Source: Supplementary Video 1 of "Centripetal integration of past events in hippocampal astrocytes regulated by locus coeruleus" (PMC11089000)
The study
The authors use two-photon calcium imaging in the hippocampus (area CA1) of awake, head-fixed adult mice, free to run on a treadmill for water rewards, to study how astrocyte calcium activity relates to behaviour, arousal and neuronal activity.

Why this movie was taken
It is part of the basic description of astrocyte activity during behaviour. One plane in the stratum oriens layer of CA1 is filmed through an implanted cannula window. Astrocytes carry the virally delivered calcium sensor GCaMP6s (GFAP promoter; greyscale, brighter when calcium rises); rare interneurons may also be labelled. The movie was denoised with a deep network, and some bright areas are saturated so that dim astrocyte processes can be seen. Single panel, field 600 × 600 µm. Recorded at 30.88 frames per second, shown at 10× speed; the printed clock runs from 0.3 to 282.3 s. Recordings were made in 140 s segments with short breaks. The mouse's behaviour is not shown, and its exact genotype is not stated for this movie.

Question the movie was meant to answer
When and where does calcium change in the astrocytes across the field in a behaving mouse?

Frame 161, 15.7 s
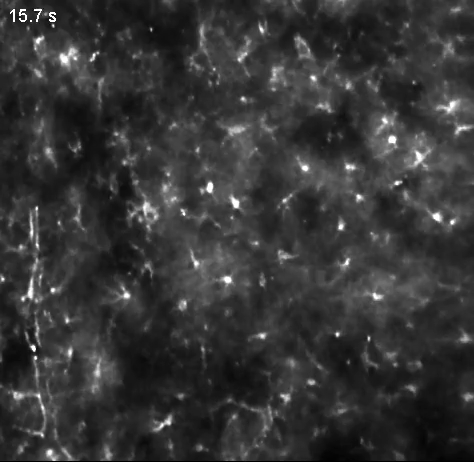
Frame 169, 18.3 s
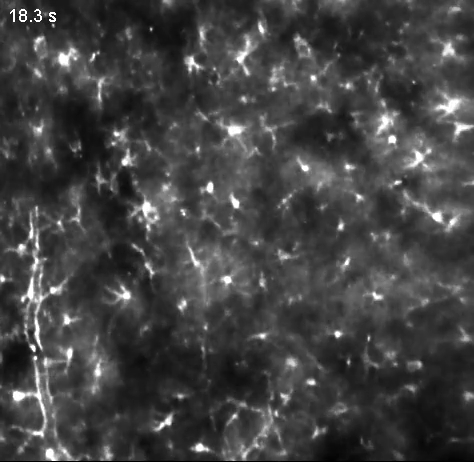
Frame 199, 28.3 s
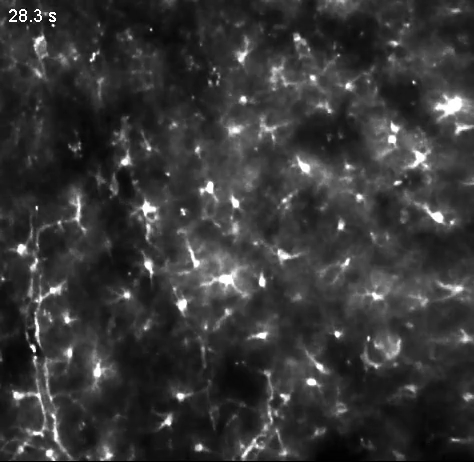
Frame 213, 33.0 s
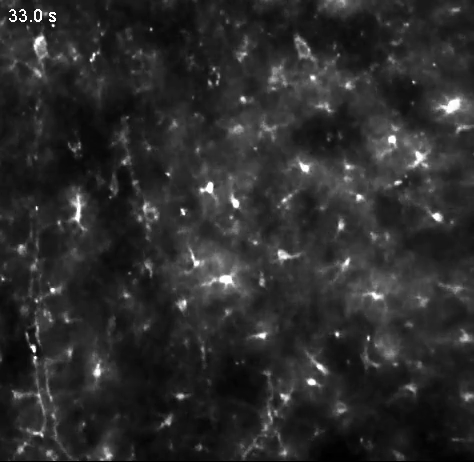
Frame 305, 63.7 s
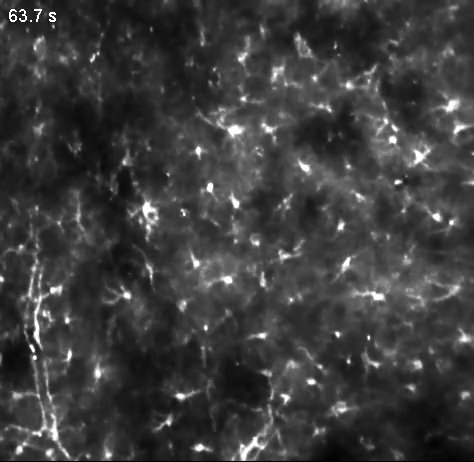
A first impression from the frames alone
Each of the three strongest events is followed by a weak shared rise. Seen: the strong events near 11, 61 and 153 s recruit nearly all somata. The next shared rise is weak in all three cases: about 30% of first-event level at 42-57 s, the partial third event from 84 s, and the low plateau of the sixth from 190 s. A stronger somatic event returns only later (61 s, and the mid-strength one at 245 s). Inference: a strong whole-cell release may leave the soma temporarily harder to recruit, through store depletion, IP3-receptor inactivation or receptor desensitisation, while processes still report the input. Weaker arousal at those moments would explain it equally well. Three cases are few, and behaviour is not shown.

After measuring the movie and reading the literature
Weak astrocyte rises after strong ones: already reported
After each of three strong shared calcium events in hippocampal astrocytes the next event is weak, but most events in this movie are weak anyway, and the source paper already reports that recent activity dampens these cells.

No pupil, running, noradrenaline or ER-calcium signal accompanies this movie, so the cause of the weak events and any store mechanism are untested here. What can be checked is the calcium pattern.

Nearly all astrocytes in this stratum oriens field brighten together three times (peaks near 21, 67 and 162 s). In 3 of 3 cases the next shared rise is weak, about 0.25, 0.35 and 0.22 of the largest somatic event. Drift is below a pixel and the segment splice lies outside the pairs. The observation stands.

The order alone says little. Six of nine events are weak, and 24% of shuffled orders give the same pattern. Events 61 and 94 s after a strong one are about as weak as one 26 s after, and a full event comes 46 s after another. The surrounding gliapil is weak in the same events, so most of the weakness lies upstream of the soma.

A smaller history effect may be present. After 2 of 3 strong events (rises at 53 and 93 s) the signal fades from early to late, soma-like pixels; these followed the highest 20-s calcium. A memoryless model overpredicts somata clearly in only 1 of 3 (0.85 v 0.63 observed at 93 s). Against it, the soma/ring ratio at 93 s equals that at 129 s, a small event at 224 s fades with no strong event in the 20 s before, and the pre-level correlation depends on two events.

In Video 2 strong-then-weaker occurs in 3 of 3, but clear fading in 0 of 3; those intervals are longer and pre-event calcium low. In Video 6 there is one very small case. In Video 7, responses at about 40 s displayed spacing held up in 6 of 7 repeats, the last being 0.53. Long somatic block is therefore unlikely.

The source paper already makes the point: a fading event straight after a propagating one (Fig. 6c), fading only at small pupil (Fig. 6d) and in small events (Fig. S12a), slope falling with the previous 20 s of calcium (Fig. 6f), and LC-evoked responses falling with pre-stimulus calcium, which it attributes to partly depleted stores (Fig. 7o-q). Fedotova et al. (PMC10278990) reported the same refractoriness for closely spaced runs in cortex, with the same proposed mechanism.

Best reading: input size sets most of the amplitude, with at most a modest, short history effect. Nothing new is established; low interest.

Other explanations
1. Input size alone with thresholded propagation, no memory: 30%. For: gliapil also weak; 224 s here and the small Video 6 bump at trace position 312 (-0.11) fade without a recent strong event; paper's Fig. S12a and Fig. 6d show fading only among small, low-pupil events. Against: at 93 s distal signal (0.60) exceeds that at 129 s (0.31), yet late pixels rise less (0.23 v 0.40). Input duration may explain part.

2. Long somatic refractoriness (over about 40 s): 5%. Against: full event at 67 s; third strong event without selective failure; Video 7 repeats. Video 7 stimuli carry no on-screen mark and equal strength is not confirmed.

3. Artefact (splice, saturation, pixel selection, decaying baseline): 5%. The splice is outside the pairs and independent maps agree; but the deficit in soma ROIs is much smaller than in late pixels, and residual decay may exaggerate the 53 s slope (-0.25 by rise, -0.12 absolute).

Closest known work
PMC11089000 (source; opened): same preparation, same claim; uses a 20-s pre-event mean with pupil and LC stimulation, rather than time since the last strong event.

PMC10278990 (Fedotova 2023; passages opened): mouse somatosensory cortex; astrocyte response to the second of two runs less than 30 s apart is reduced (active-area ratio 0.33 v 0.93 in neurons), called refractoriness and attributed to store depletion and IP3-receptor inactivation; also distal-to-soma spread. Differs in region and known trigger. What is left as new here: nothing established.

PMC4468378 (search abstract only; not opened): alpha1-adrenoreceptors desensitise in slices. PMC4080721 (Paukert 2014): seen only as a reference.

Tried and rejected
Per-cell memory test: cells with larger strong events also had larger following weak events (Spearman 0.35-0.46), against a per-cell cost; difference scores gave -0.11 to -0.31, which gain scaling would also give. Not used. Soma/ring ratios per event (1.17-1.80) overlap: 93 s (1.31) equals 129 s (1.30), against selective soma loss by that measure.

Video 7: pre-level v evoked rise r = -0.79 (n = 8) shares the baseline; v absolute peak r = -0.46, P 0.25. The 0.53 response follows a segment opening on a decaying signal at 274.5 s.

My earlier statement that Video 2 shows soma-selective weakening in one case by eye is narrowed: the delay-bin slope there is only -0.04.

